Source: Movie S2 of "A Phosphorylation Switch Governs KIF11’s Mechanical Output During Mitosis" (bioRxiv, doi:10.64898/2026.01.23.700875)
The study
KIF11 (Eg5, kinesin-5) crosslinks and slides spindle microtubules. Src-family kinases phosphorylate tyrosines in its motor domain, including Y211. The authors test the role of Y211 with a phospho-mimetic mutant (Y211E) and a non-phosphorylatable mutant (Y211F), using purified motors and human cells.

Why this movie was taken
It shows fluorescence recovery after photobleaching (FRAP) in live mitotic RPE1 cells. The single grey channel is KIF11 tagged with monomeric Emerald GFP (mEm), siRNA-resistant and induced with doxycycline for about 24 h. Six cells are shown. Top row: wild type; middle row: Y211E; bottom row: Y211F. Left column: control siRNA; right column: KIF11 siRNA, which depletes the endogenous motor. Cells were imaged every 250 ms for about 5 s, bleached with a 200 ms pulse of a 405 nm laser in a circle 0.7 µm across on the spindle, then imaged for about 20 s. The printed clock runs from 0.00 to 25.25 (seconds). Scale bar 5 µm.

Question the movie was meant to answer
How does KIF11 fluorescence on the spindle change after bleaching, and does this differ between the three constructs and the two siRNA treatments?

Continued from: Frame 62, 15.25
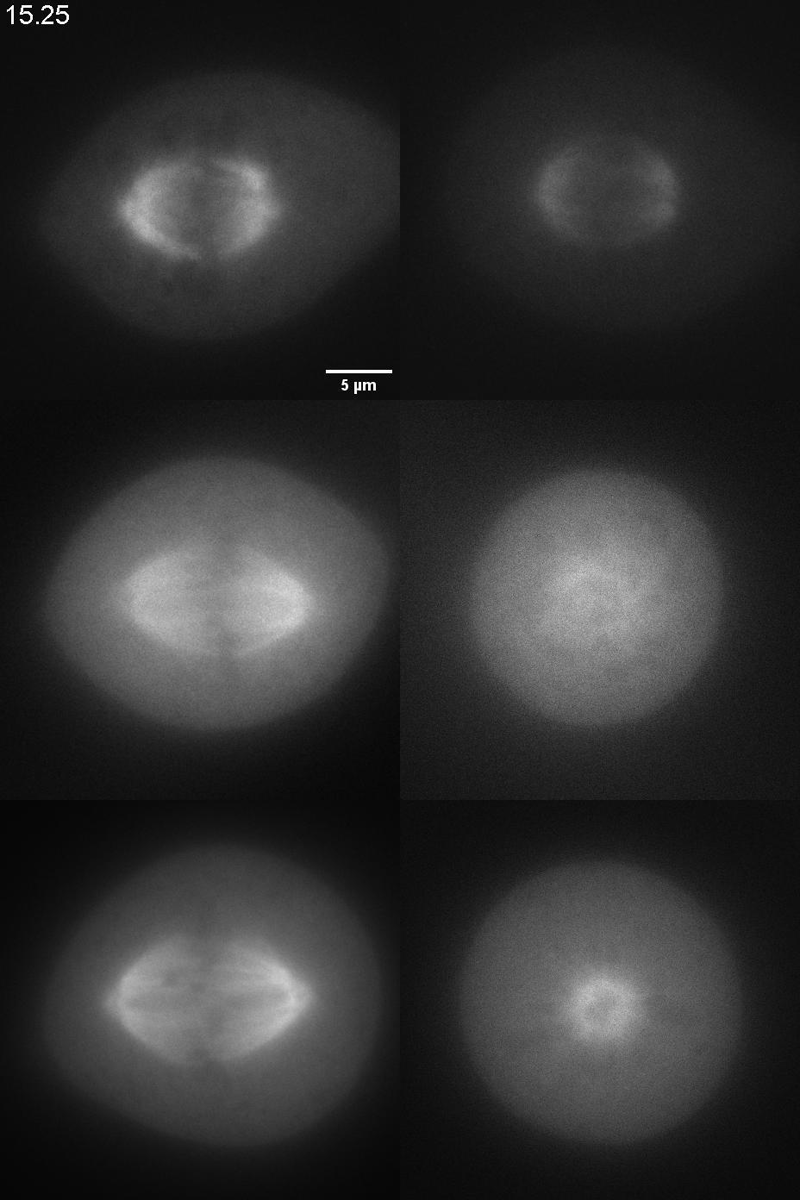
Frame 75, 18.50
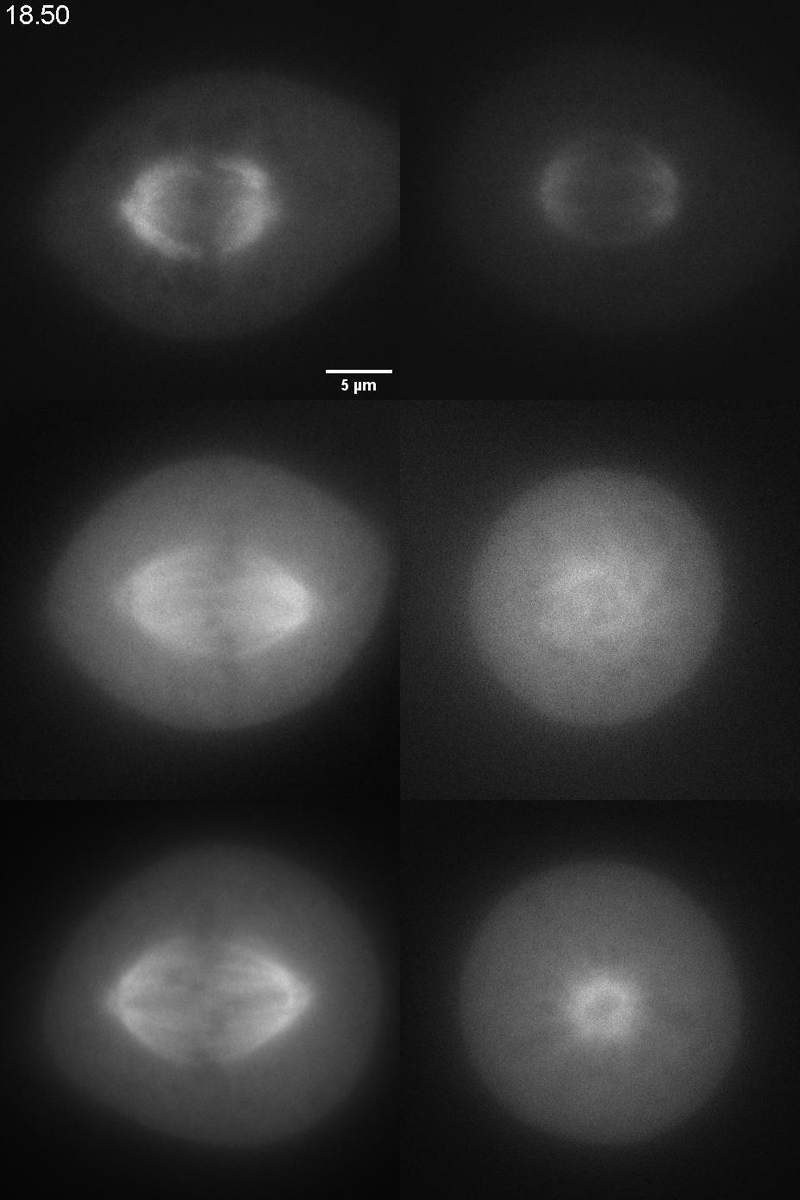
KIF11 recovery creeps on, most clearly in wild type: about 13 s after the pulse its patches have regained roughly 69–75% of the lost signal relative to the rest of the cell, a gain of 4–6 points over this interval. The control Y211F cell gains similarly, while control Y211E and both depleted mutants are nearly flat at about 76–83%. Many bound motors have probably been replaced, yet each pattern persists. Where KIF11 sits is probably set by microtubule density and local binding affinity, with new arrivals refilling the same sites.

In the Y211F control cell, small motor-poor gaps between fibres shift slightly in contrast, probably because bundles or chromosomes are moving through focus.

The wild-type control spindle draws in by about another 0.2 µm, and its spindle signal has faded more than its cytoplasm since the start. Fluorophore loss alone should lower both alike, so this cell may also be losing in-focus bound motor, through shortening, tilt or focus drift. In the depleted wild-type cell, spindle and cytoplasm still fade together.

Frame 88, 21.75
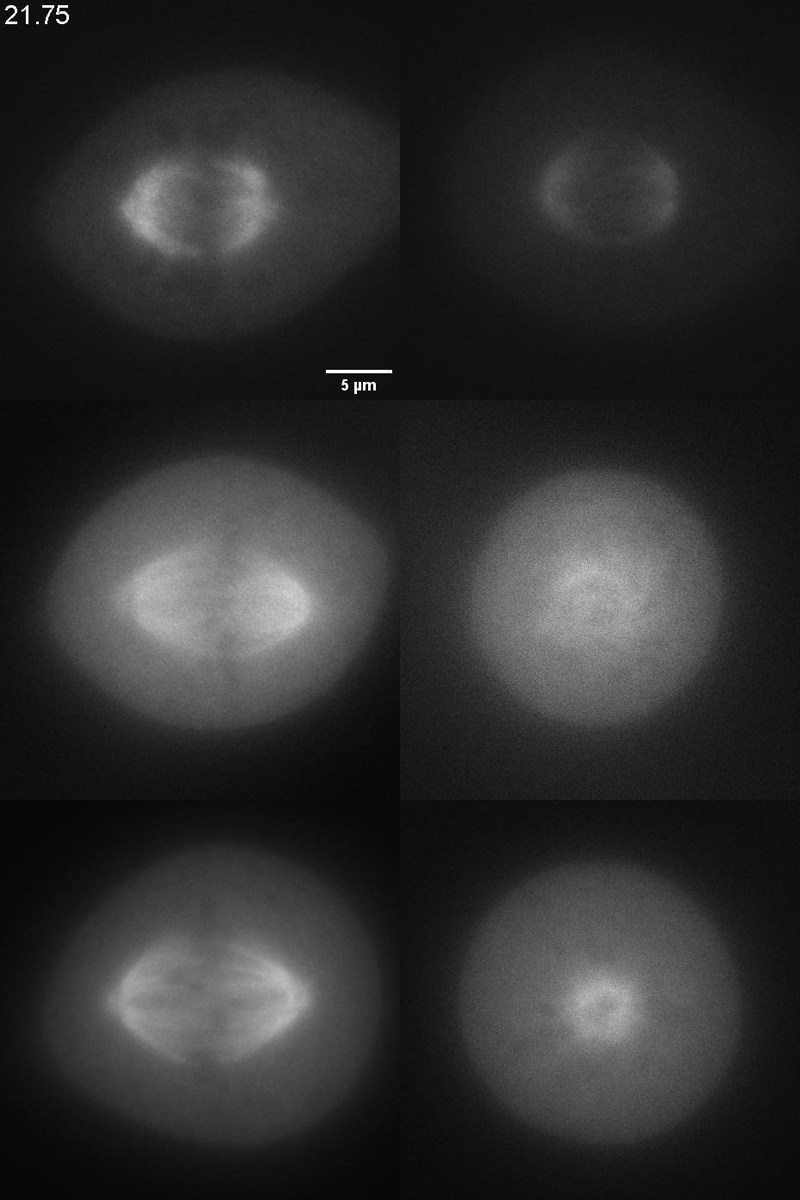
KIF11 is close to its new steady state about 16 s after the pulse. Recovery changes by only a few points over this interval: wild-type patches stand at about 72–77% of the lost signal relative to the rest of their cells, and the mutants at about 76–88%. The Y211F ring stays closed and central, and depleted Y211E keeps its mostly diffuse layout. The bleached halves of the four bipolar spindles remain about 6–12% dimmer relative to their partners, so a small slow or locally retained population remains possible, although spindle tilt would also leave such an imbalance.

A darker band persists across the equator of the Y211E control spindle and extends just beyond its edge. It is probably the chromosome plate excluding motor, combined with sparser binding at mid-spindle. It does not split into two, so this cell shows no anaphase onset. The bleached zone earlier stopped near this band.

The wild-type control spindle looks shorter again, now about 11 µm tip to tip, while the Y211E control spindle has not changed. Wild-type fluorescence in the depleted cell drifts lower in spindle and cytoplasm together.

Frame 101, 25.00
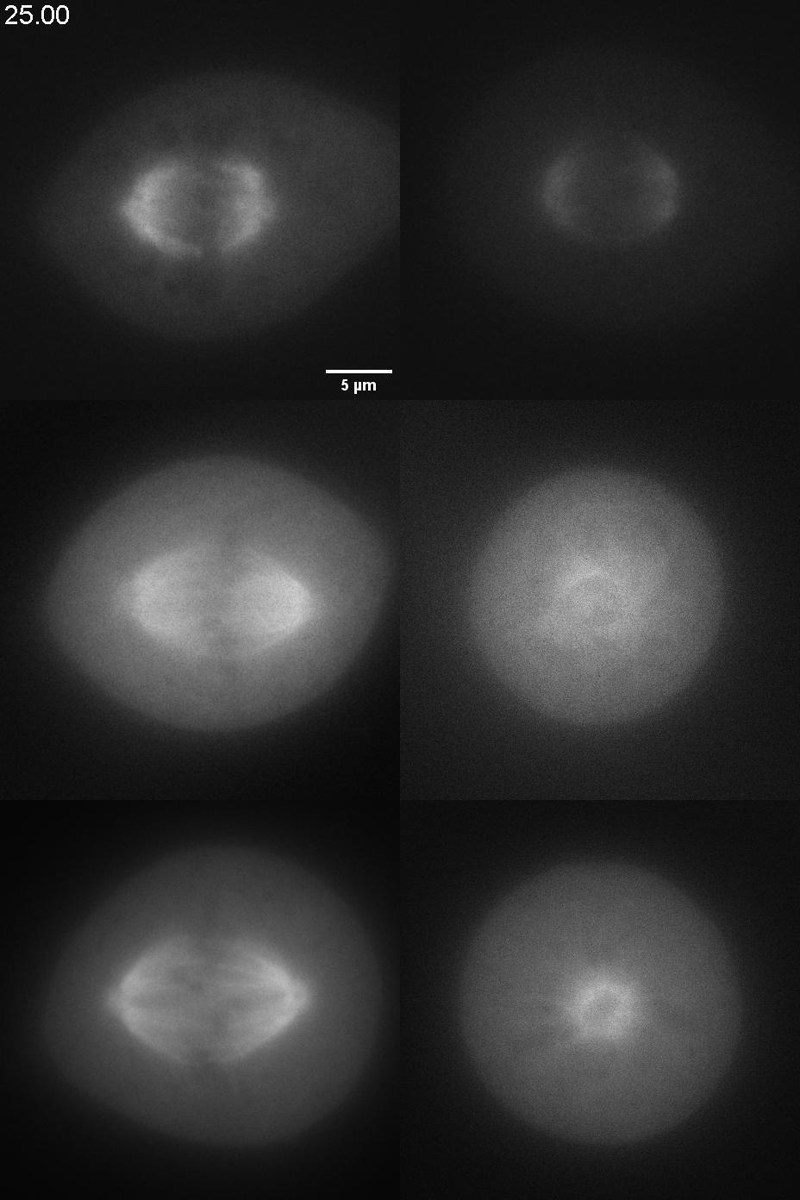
KIF11 ends the recording near a new steady state, about 20 s after the pulse. Relative to the rest of each cell, patches have regained about 75–81% of the lost signal in wild type, 84–88% for Y211E and 76–89% for Y211F. The Y211F ring stays closed. The wild-type control spindle has shortened in all by about 1.4–1.7 µm, both ends drawing in; the depleted wild-type and control Y211F spindles look about 0.5 µm shorter, and control Y211E is almost unchanged.

In the depleted Y211E cell, a faint ring around a darker centre with curved fibres is still discernible in the bright cytoplasm. This resembles a weak version of the Y211F array, so some Y211E probably does bind microtubules.

All six patches therefore turn over within seconds, and wild type is slowest early on: single-exponential half-times, each to its own plateau, are about 3 s for wild type and 1.3–2 s for the mutants. Shorter binding of the mutants could explain this, but so could their larger soluble pools. With one cell per condition, separating these needs fading-corrected curves from many cells.

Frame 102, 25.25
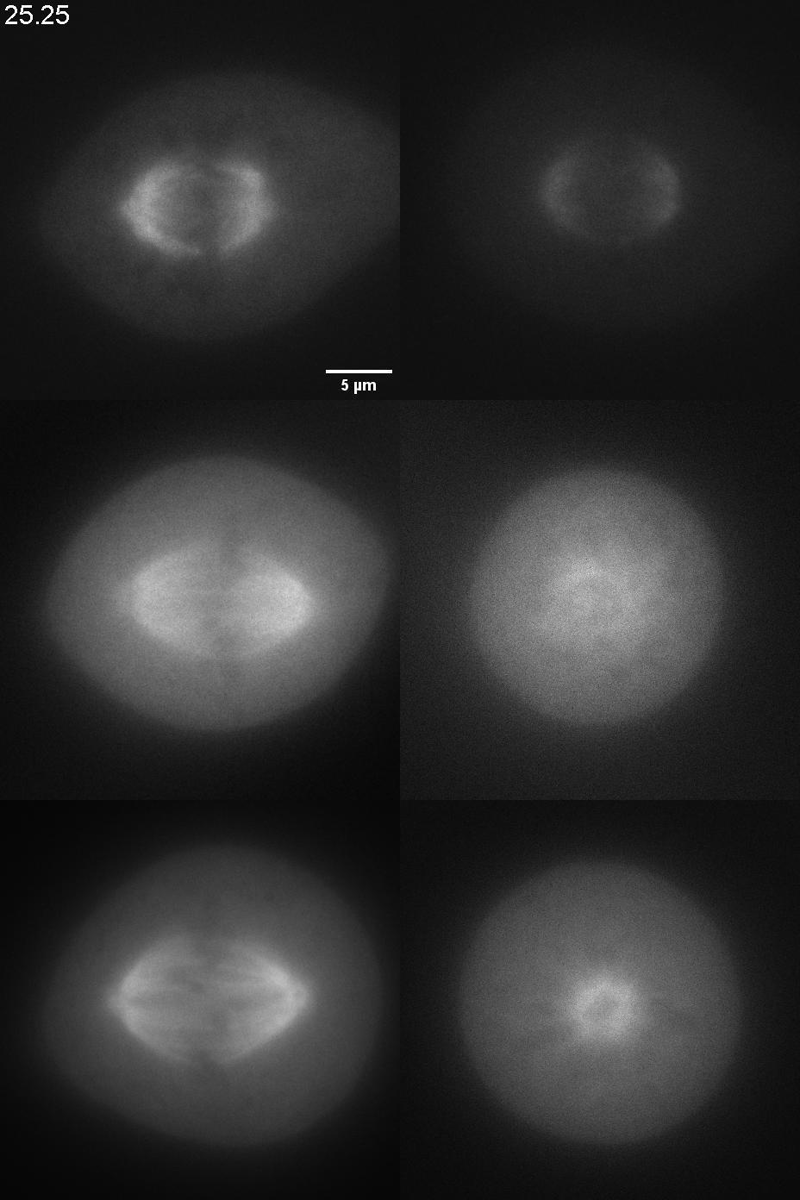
KIF11 shows no resolvable change over this last 250 ms. The four bipolar spindles keep the length and motor pattern they had a frame earlier, the Y211F ring stays closed, and small brightness differences are within frame-to-frame flicker. At tens of nanometres per second a motor would walk only about 10 nm in this time, and any binding and release is balanced and therefore invisible.

In the depleted Y211E cell, the faint arc around a darker centre is slightly less distinct but still present. Similar structure was there before the pulse, which favours motor bound to a real microtubule array over camera noise.

The Y211E patch in that cell took about 2 s to half-fill, slower than free diffusion would probably need across a patch this size, so some of the refilling may report binding and release on this array. Its large diffuse pool still makes it the weakest of the six cells for judging turnover on microtubules.

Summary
KIF11 crosslinks spindle microtubules while exchanging with a soluble pool. From 0.00 to 5.00, wild-type motor decorates bipolar spindles with or without endogenous KIF11. Both mutants decorate bipolar spindles when endogenous KIF11 is present, with less contrast against the cytoplasm. After depletion, Y211F forms a central, probably monopolar ring, and Y211E is mostly diffuse around a weak central array.

The pulse darkens patches by 5.25, to about 35% of their earlier level in wild type and 50–60% in the mutants, and briefly brightens the rest of the mutant cells, probably by reviving reversibly dark tags. By 8.75 wild-type patches have regained about 41–48% of the loss and mutants 53–68%; by 12.00, 55–63% and 68–78%; by 25.00, 75–81% and 76–89%. Filling is too fast for walking, so binding and release probably drive it. The Y211F ring closes by about 7.5–8.75.

Wild-type fluorescence after depletion falls to about a third of its first-frame level, in spindle and cytoplasm together and partly in steps, consistent with imaging loss plus illumination changes. The wild-type control spindle shortens by about 1.4–1.7 µm over the movie.

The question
Partly answered. Fluorescence drops at 5.25 and returns within seconds in all six cells, fast at first and then with a slow tail to the end. Wild type recovers more slowly than either mutant: half-times, each to its own plateau, are about 2.8 s (control) and 3.2 s (depleted), against 1.3 and 1.9 s for Y211E and 1.9 and 2.1 s for Y211F. Starting the comparison at 5.50, after the brief brightening has largely faded, keeps the order but narrows the gap. There is no clear siRNA effect on wild type; the depleted Y211E cell is somewhat slower than its control. Larger soluble pools, patch position, dark-state recovery of the tag, fading and possible mixed tetramers prevent ranking unbinding rates, and one cell per condition cannot establish a difference.

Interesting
1. In the Y211E control spindle the bleached zone spreads through its own half-spindle and stops near the equator; that half is about 13% dimmer relative to the other at 8.75 and 7% at the end. Released motors may rebind nearby many times before crossing the chromosome plate, or few microtubules may link the halves there. Tilt could add to the late imbalance. Medium confidence. Test by bleaching a whole half-spindle and following both halves.

2. The wild-type control spindle draws in at both ends, and motor on its equatorial fibres becomes sparser. A slight inward trend is already present before 5.00, so the pulse is unlikely to be the only cause. At over 3 µm per minute this is quick for a spindle (RPE1 anaphase elongation is about 0.8 µm per minute, PMC9393730), so tilt, focus drift or fading pole tips are serious alternatives. Test with unbleached controls, z-stacks and a centrosome marker.

3. The four bipolar cells are elongated roughly along the spindle, while the two depleted mutant cells are round. Spindle geometry or longer arrest may explain this, or a bipolar spindle may be seen end-on, which would also give the Y211F ring its motor-poor core. The paper's monastrol-washout movie shows bipolar spindles in round cells after arrest, so bipolarity alone does not elongate the cell. There the depleted cell that appears to be Y211F becomes bipolar, while the one that appears to be Y211E stays monopolar for 30 minutes. Low confidence. Test with 3D imaging of tubulin and centrosomes from mitotic entry.

